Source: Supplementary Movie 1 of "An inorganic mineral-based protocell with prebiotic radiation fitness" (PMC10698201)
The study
The authors make membrane-free coacervate droplets, a model of primitive cells, by mixing inorganic polyphosphate (polyP) with either manganese ions (polyP-Mn droplets) or the short peptide arginine-glutamate-arginine (polyP-RER droplets). They compare the properties of the two droplet types and test how they respond to gamma radiation.

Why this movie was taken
It belongs to the part of the work where the two droplet types are combined. No living cells are present and no radiation is described for this step. PolyP-RER droplets were first loaded with single-stranded DNA carrying the green dye 6-FAM, then mixed with polyP-Mn droplets at room temperature. Green fluorescence reports the labelled DNA; no dye is described for the polyP-Mn droplets. One panel; no clock, labels or scale bar are visible in the two frames supplied. The frame interval is not given, and it is not stated whether a bright-field image is overlaid.

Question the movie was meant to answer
What happens, and how quickly, when DNA-loaded polyP-RER droplets meet polyP-Mn droplets?

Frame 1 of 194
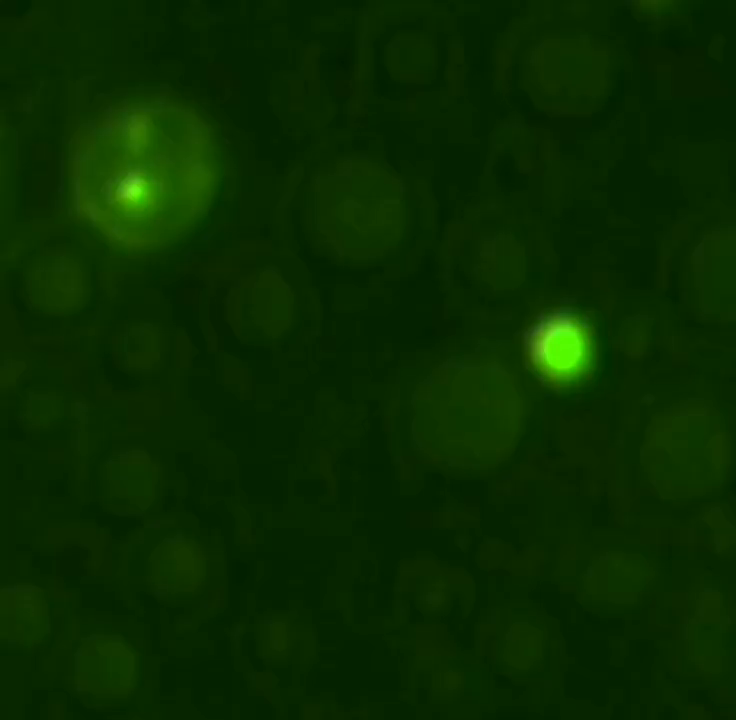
The system is a mixture of two liquid compartments without membranes. In each, negatively charged polyphosphate chains are condensed by a positive partner, either manganese ions or the arginine-rich RER peptide. Interfacial tension keeps the droplets round, while molecules inside can diffuse and cross the boundary. In other condensates arginine binds nucleic acid more strongly than lysine does (PMC7492283), which probably helps the polyP-RER droplets retain their 6-FAM-DNA. The experiment asks whether, on contact, the two liquids stay apart, fuse and blend, or nest one inside the other, and where the DNA goes.

At this moment one small, round droplet holds concentrated DNA, so it is probably an intact polyP-RER droplet. It lies close to a larger, dim droplet, probably polyP-Mn, with a clear gap between them. Its signal is saturated, so small losses of DNA would not show. Elsewhere, a large droplet carries weak, diffuse DNA signal around one bright spot and a fainter one. It may have taken in polyP-RER material that is releasing DNA. Equally, a DNA-rich droplet may lie out of focus above or below it, with the large droplet bending and spreading its light. The many other dim droplets are probably polyP-Mn with little or no DNA; their faint signal could also be background or a bright-field overlay.

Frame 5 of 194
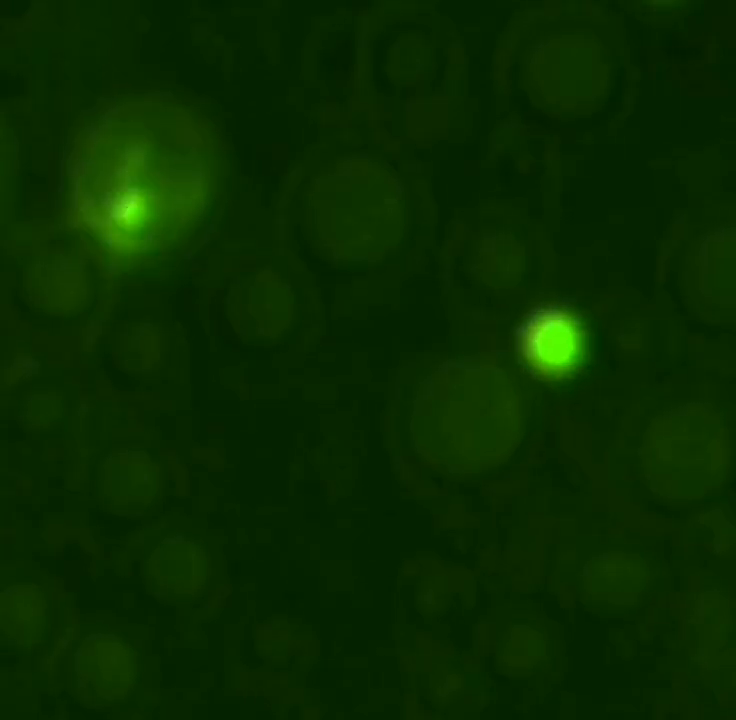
The DNA signal in and over the large, diffusely labelled droplet changes its pattern in a single step. The bright spot shifts toward the near edge, the fainter one draws out into a streak pointing at it, light gathers at that edge, and the glow across the rest of the droplet falls. Flow inside a mixing liquid could do this. So could a separate DNA-rich droplet, lying above or below, that moves sideways while the large droplet acts as a lens and stretches its image. The total DNA signal at this site rises by about 8%, which simple redistribution of DNA already in focus would not explain; this leans toward a change in position or depth. Further release of DNA is not shown.

The compact DNA-loaded droplet only drifts slightly beside its large, dim neighbour. It stays round and saturated, the gap between them remains, and the neighbour gains no evident DNA signal, so there is no visible fusion or detectable DNA transfer.

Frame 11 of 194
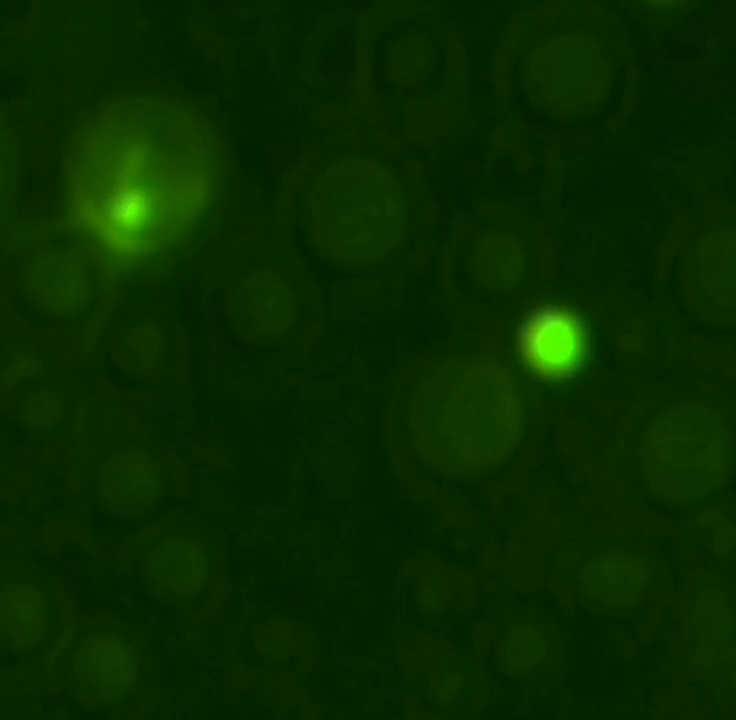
Nothing happens to either DNA-bearing compartment over this interval. In the large droplet the bright spot, the streak and the DNA-rich edge keep exactly their places and shapes, and the compact DNA-loaded droplet does not move at all. Even small surrounding droplets, which should jiggle in solution, are frozen, so this is one exposure shown repeatedly. It therefore says nothing about how viscous either liquid is, or whether the streak would have rounded up or blurred.

The compact droplet and its dim neighbour are still shown with a clear gap between them, and the neighbour gains no DNA signal, so the two liquids have not yet met.

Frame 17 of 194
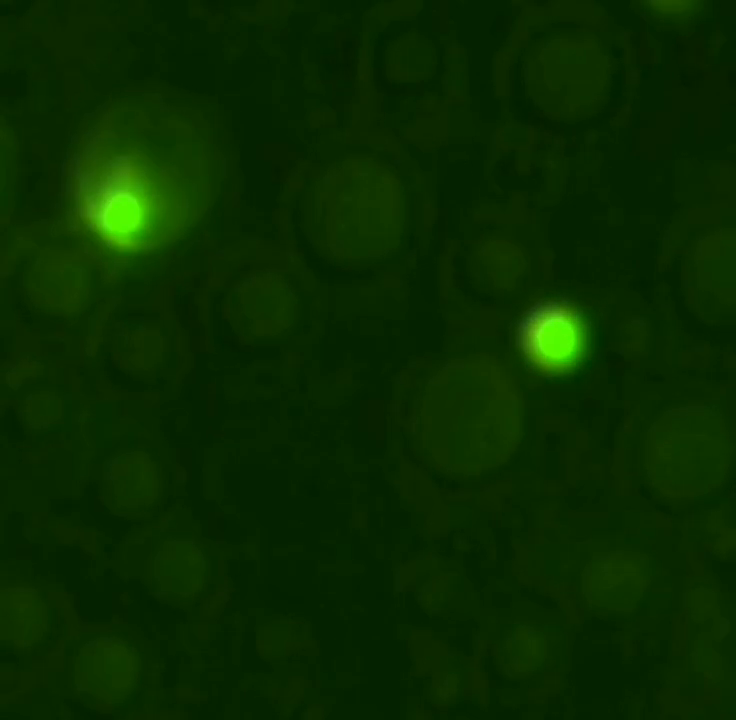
The DNA in and around the large droplet now sits mainly in one compact, round compartment near its edge, so an intact polyP-RER droplet is probably lodged in, on or over the polyP-Mn liquid. The spot becomes larger and saturated in one step, while the streak shrinks to a short plume and the diffuse signal across the rest of the large droplet falls. DNA could be re-condensing, but the total DNA signal at this site also rises, by at least 16%, which gathering of the same DNA would not explain. A DNA-rich droplet shifting relative to the large one, which had been bending its light into streaks, fits better. This makes release of DNA into the large droplet at the start less likely.

The isolated DNA-loaded droplet also makes a small drift in this same step, slightly away from its dim neighbour. It stays round and saturated, and the neighbour still gains no detectable DNA.

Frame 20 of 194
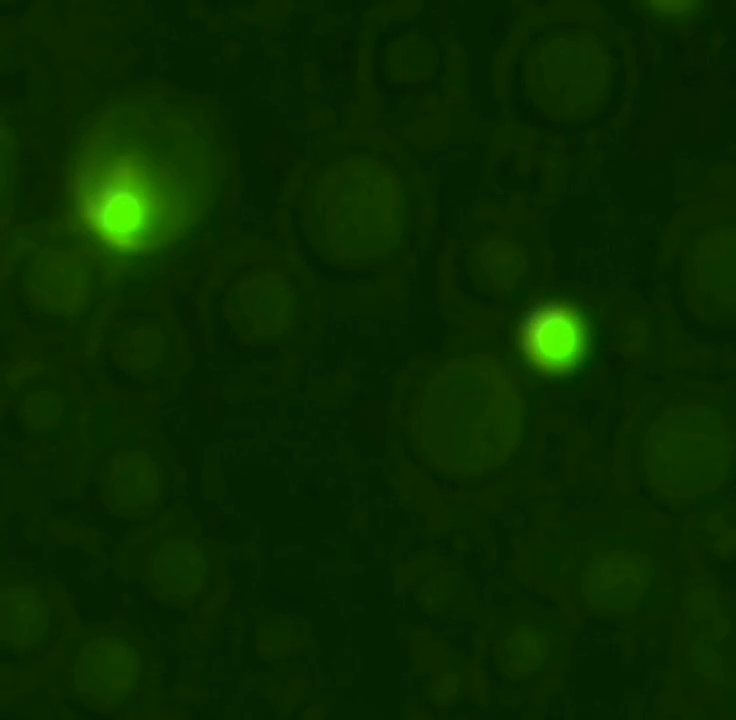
Neither DNA-loaded compartment changes detectably over this interval. The DNA-rich droplet at the edge of the large, probably polyP-Mn, droplet keeps its round outline and short plume, and the isolated polyP-RER droplet stays round, saturated and separate from its dim neighbour, which gains no DNA signal.

Even the small droplets, which should jiggle a little in solution, hold their places, so this is probably again one exposure repeated over several frames rather than a real pause. The stillness therefore says little about how viscous the two liquids are or how firmly polyP-RER holds its DNA. It does suggest that the system is sampled in steps, so the speed of fusion or DNA transfer should be judged between steps, not from the number of still frames.

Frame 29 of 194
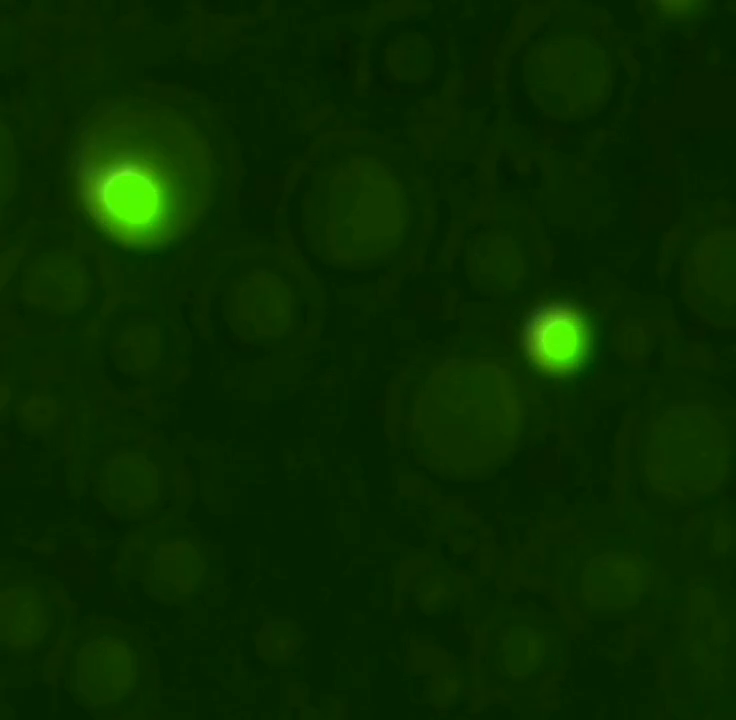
The DNA-rich droplet is moving further over or into the large, probably polyP-Mn, droplet while keeping its DNA concentrated. After another run of repeated images, a single step carries its bright core inward from the edge, by about a quarter of the large droplet's radius. The core roughly doubles in area and becomes slightly oval, and the plume disappears. The faint signal across the rest of the large droplet stays about the same, so DNA is not detectably spreading into it and the two liquids probably remain distinct.

The large droplet may be engulfing the polyP-RER droplet, with wetting at their interface stretching it into an oval. Equally, the DNA-rich droplet could be sliding above or below it, with the large droplet acting as a lens that alters its apparent size and shape. Because the core is saturated, its growth does not prove a gain of DNA.

The isolated DNA-loaded droplet barely changes, so a field-wide shift in exposure or focus is unlikely. It drifts slightly away from its dim neighbour, which still gains no detectable DNA.

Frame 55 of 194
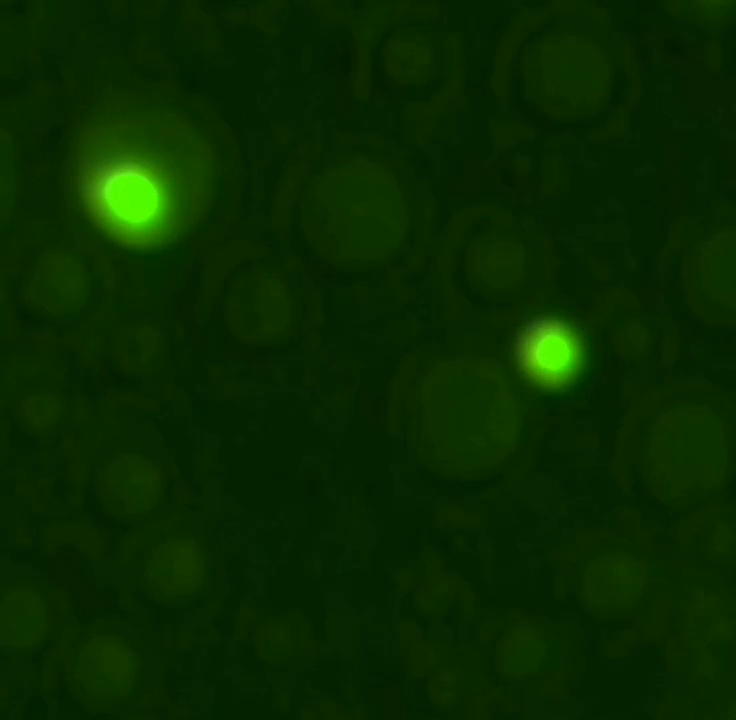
The isolated polyP-RER droplet now approaches its dim, probably polyP-Mn, neighbour in at least two small steps, reversing its earlier slight drift away and clearly narrowing the gap. The neighbour and surrounding droplets hold their places, so bulk flow or stage drift is unlikely. Random thermal motion could explain so short a path. Gradients of manganese or peptide leaking from the droplets might also draw it in, but that is a guess. Its saturated core shrinks slightly within a broad halo, which could reflect a change in depth as well as some loss of DNA. The neighbour gains no detectable DNA, so fusion has not visibly begun.

The DNA-rich droplet in or over the other large droplet keeps its oval core and off-centre position. Because the isolated droplet moves meanwhile, this stillness is probably real: the arrangement has settled for now, with DNA still concentrated and the two liquids not visibly blending.

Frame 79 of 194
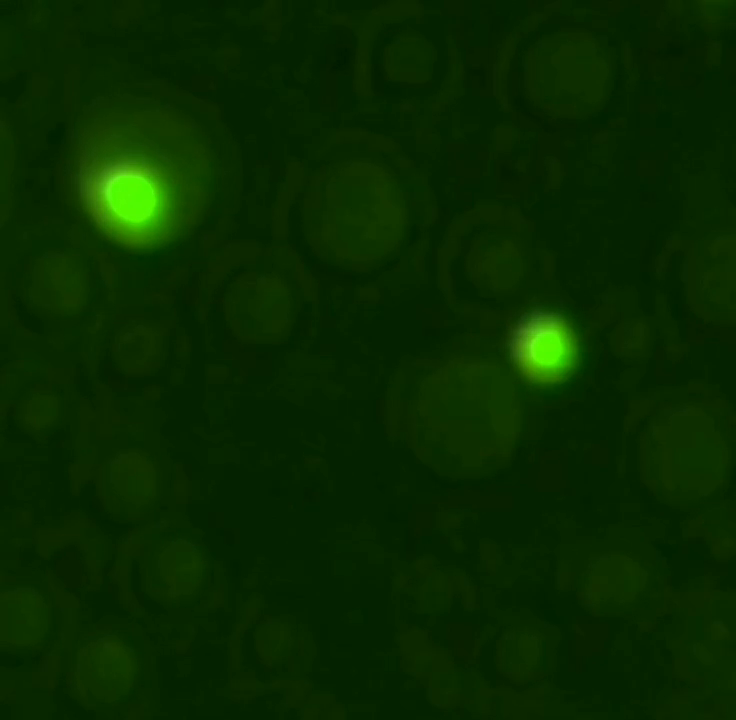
The isolated polyP-RER droplet has stopped closing on its dim, probably polyP-Mn, neighbour and instead creeps around it in at least two tiny steps, with the gap between them barely changed. This sideways path weakens my suggestion that leaking manganese or peptide draws it in; thermal motion or weak local flow is enough. The droplet stays round, and no bridge or DNA gain appears in the neighbour. Their outlines remain clearly apart, by roughly half the small droplet's width, so the two liquids have most simply not yet met; this is too wide for a thin film of solution squeezed between touching droplets.

The other DNA-rich droplet holds its oval core and off-centre place in or over the large droplet, whose faint glow does not rise. Its saturated core is about 8% smaller in area, more than the flicker, while the isolated core barely changes. Dye bleaching, slow DNA loss or a change in depth could each do this. DNA thus remains concentrated, with no sign of blending at either site.

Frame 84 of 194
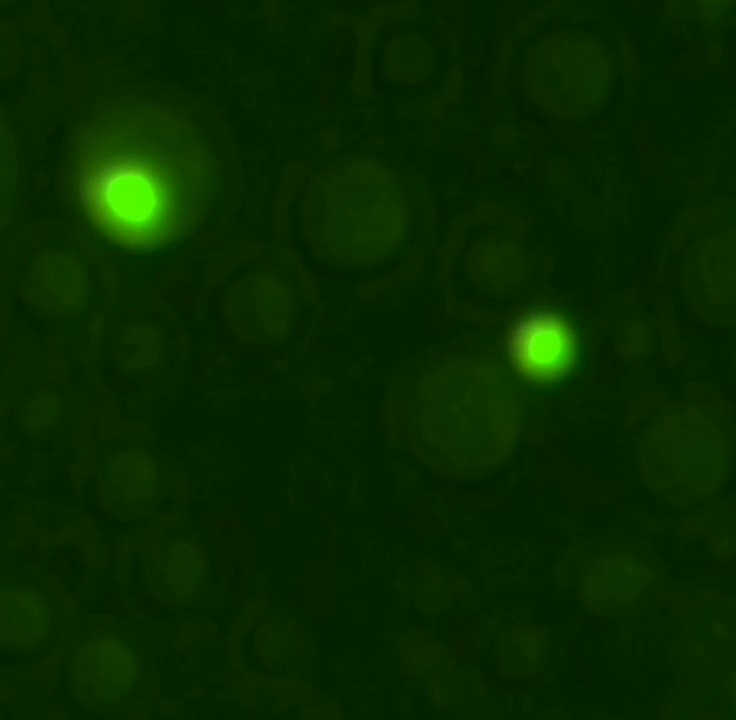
The isolated polyP-RER droplet completes the last of its tiny steps around its dim, probably polyP-Mn, neighbour at the start of the interval, then shows no further change because the same exposure is repeated. The step runs along the neighbour's edge and leaves the gap essentially unchanged, so the droplet is neither being pulled in nor spreading over the other liquid. Thermal motion or weak local flow remains sufficient. The two outlines are still clearly apart and the neighbour gains no detectable DNA, so the liquids have not yet met.

The DNA-rich droplet in or over the other large droplet keeps its off-centre place and the faint glow around it. Its saturated core shrinks by a further 5% or so, continuing the slow decline that bleaching of 6-FAM, a little DNA loss or a change in depth could produce; the isolated core is unchanged. Both droplets still hold their DNA concentrated, with no visible fusion or blending.

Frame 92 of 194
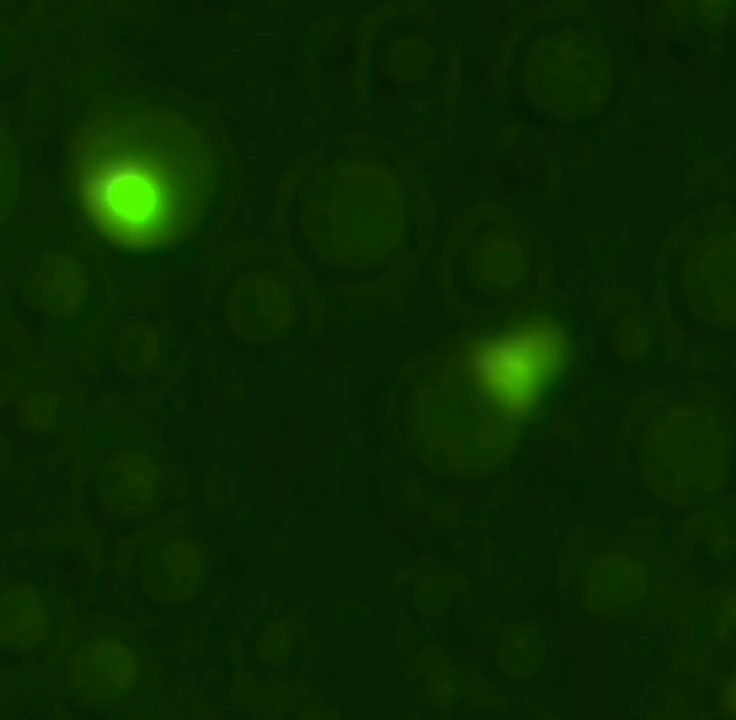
The isolated polyP-RER droplet has now reached its probable polyP-Mn neighbour and is probably starting to join it. After staying round and clearly separate through most of the interval, it crosses the gap and loses its shape between one exposure and the next. Its DNA signal forms a wedge with a broad front reaching just inside the neighbour's rim, and a fainter tail runs back to where it had been. The move is far larger than any earlier step, so something beyond the preceding drift is probably acting; once two liquids touch, interfacial tension can pull them together quickly. A DNA-rich droplet swept over or under its neighbour, with its light bent there, could also look like this.

The saturated core is gone. A tail that reaches back to the old position suggests one exposure blurred over a fast movement, though DNA spreading into a larger area would also dim it. The other DNA-rich droplet stays saturated and oval, so a general loss of light or focus is unlikely. The neighbour's far side is still dim; whether the liquids will blend or nest is not yet clear.

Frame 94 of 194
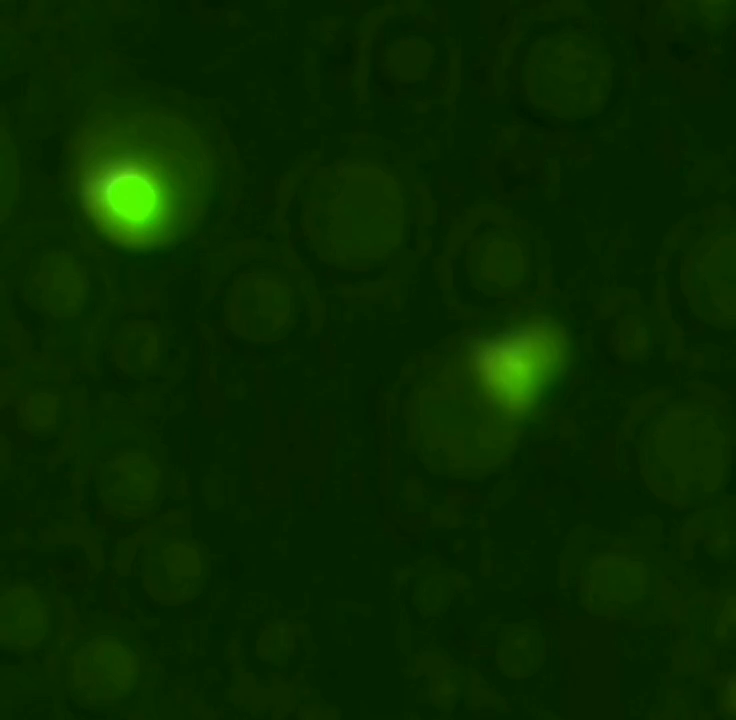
The merging pair does not visibly change over these two frames. The DNA keeps its wedge shape at the rim of the probable polyP-Mn droplet, with the same brightest point and the same faint tail, and the neighbour's far side gains no DNA. Interfacial tension should quickly round up or pull in a liquid caught in so uneven a shape, so this is one exposure shown repeatedly rather than a stalled fusion, and it says nothing about how viscous the liquids are.

The picture still allows two readings: joined liquids, or a DNA-rich droplet slipping over or under its neighbour. If the liquids have joined, the DNA should next spread through the neighbour or round up in or on it. The other DNA-rich droplet also stays unchanged, with its core still oval and saturated.

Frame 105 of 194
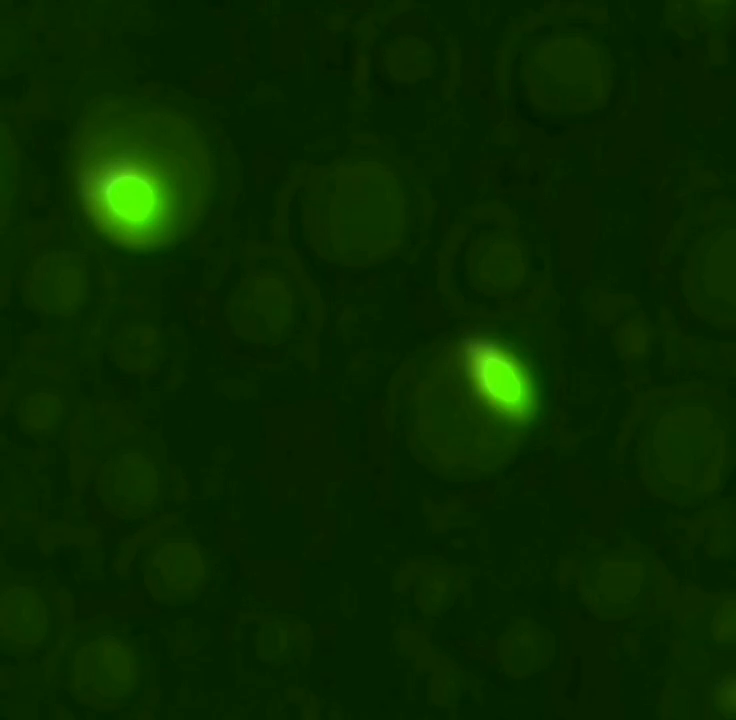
The polyP-RER droplet has joined, or come to lie against, its probable polyP-Mn neighbour without blending: its DNA is again compact and saturated, now as a lens that lies along the neighbour's rim and straddles it, partly inside and partly bulging outward. After the wedge is held through most of the interval as one repeated exposure, the tail vanishes in a single step. The neighbour's far interior gains no detectable DNA, so arginine-rich RER probably still holds the DNA in a separate liquid phase.

The lens could form as interfacial tensions flatten a partly engulfed droplet at the boundary between polyP-Mn liquid and solution, which would give it one face in each. A round droplet above or below could also look squeezed, because a large droplet's edge bends light.

The saturated core is back and about 40% larger in area than in the round droplet, which supports the wedge being a fast movement caught within an exposure and not DNA being lost. The other DNA-rich droplet stays saturated and off-centre, so both sites now show a DNA-rich compartment held off-centre on or in a larger droplet.

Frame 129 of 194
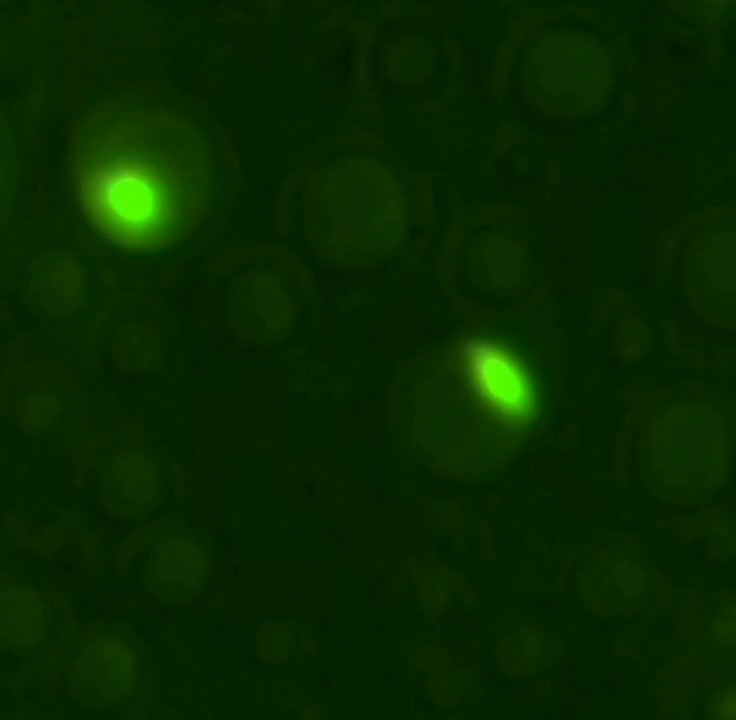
The joined pair has settled. The DNA-rich polyP-RER liquid stays as a narrow lens across the rim of its probable polyP-Mn partner, neither rounding up nor moving deeper. The interval contains more than one new exposure and the lens's centre hardly shifts between them, so this is a real rest. For immiscible drops in general, how far one is engulfed is set by the three interfacial tensions (PMC6189964), here those of polyP-RER, polyP-Mn and solution. A lens straddling the rim is what partial engulfment would give, although slow viscous relaxation or light bent by the larger droplet could also keep this shape.

The DNA remains saturated in the lens and the partner's interior does not brighten, so the two liquids are not detectably blending. The saturated cores shrink at both sites, by about 10% in the lens and 14% in the other pair, well beyond the flicker, while neither surrounding droplet gains signal. Bleaching of 6-FAM would explain a loss at both sites better than DNA transfer, though a slow change in depth or slight leakage could add to it.

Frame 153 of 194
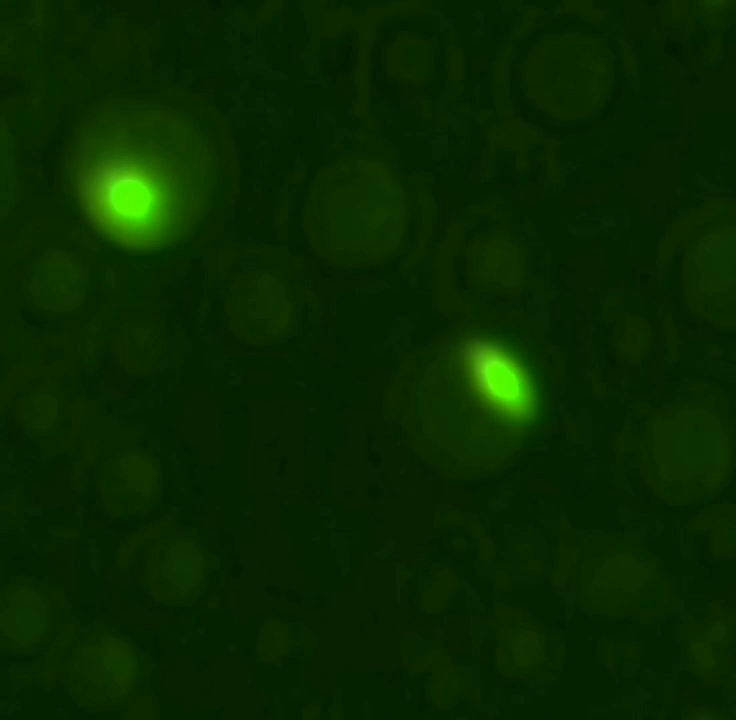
Both DNA-bearing pairs remain at rest, with the polyP-RER liquid still distinct from its probable polyP-Mn partner. The lens keeps its place, tilt and narrow outline at the rim, neither sinking inward, rounding up nor spreading further. This longer rest supports partial engulfment held by balanced interfacial tensions, although very slow relaxation or light bent by the larger droplet could still account for the shape.

The saturated cores at both sites shrink slightly, while the outer outlines of the DNA signal hardly change. The DNA-rich liquids are therefore probably not contracting; their fluorescence is fading a little. Bleaching of 6-FAM fits best, since both sites fade together and neither partner clearly gains signal. This gives more weight to the bleaching I suggested for the other pair, but slow leakage of DNA, too dilute to detect outside, remains possible. Most of the labelled DNA stays concentrated, so contact has not led to detectable blending.

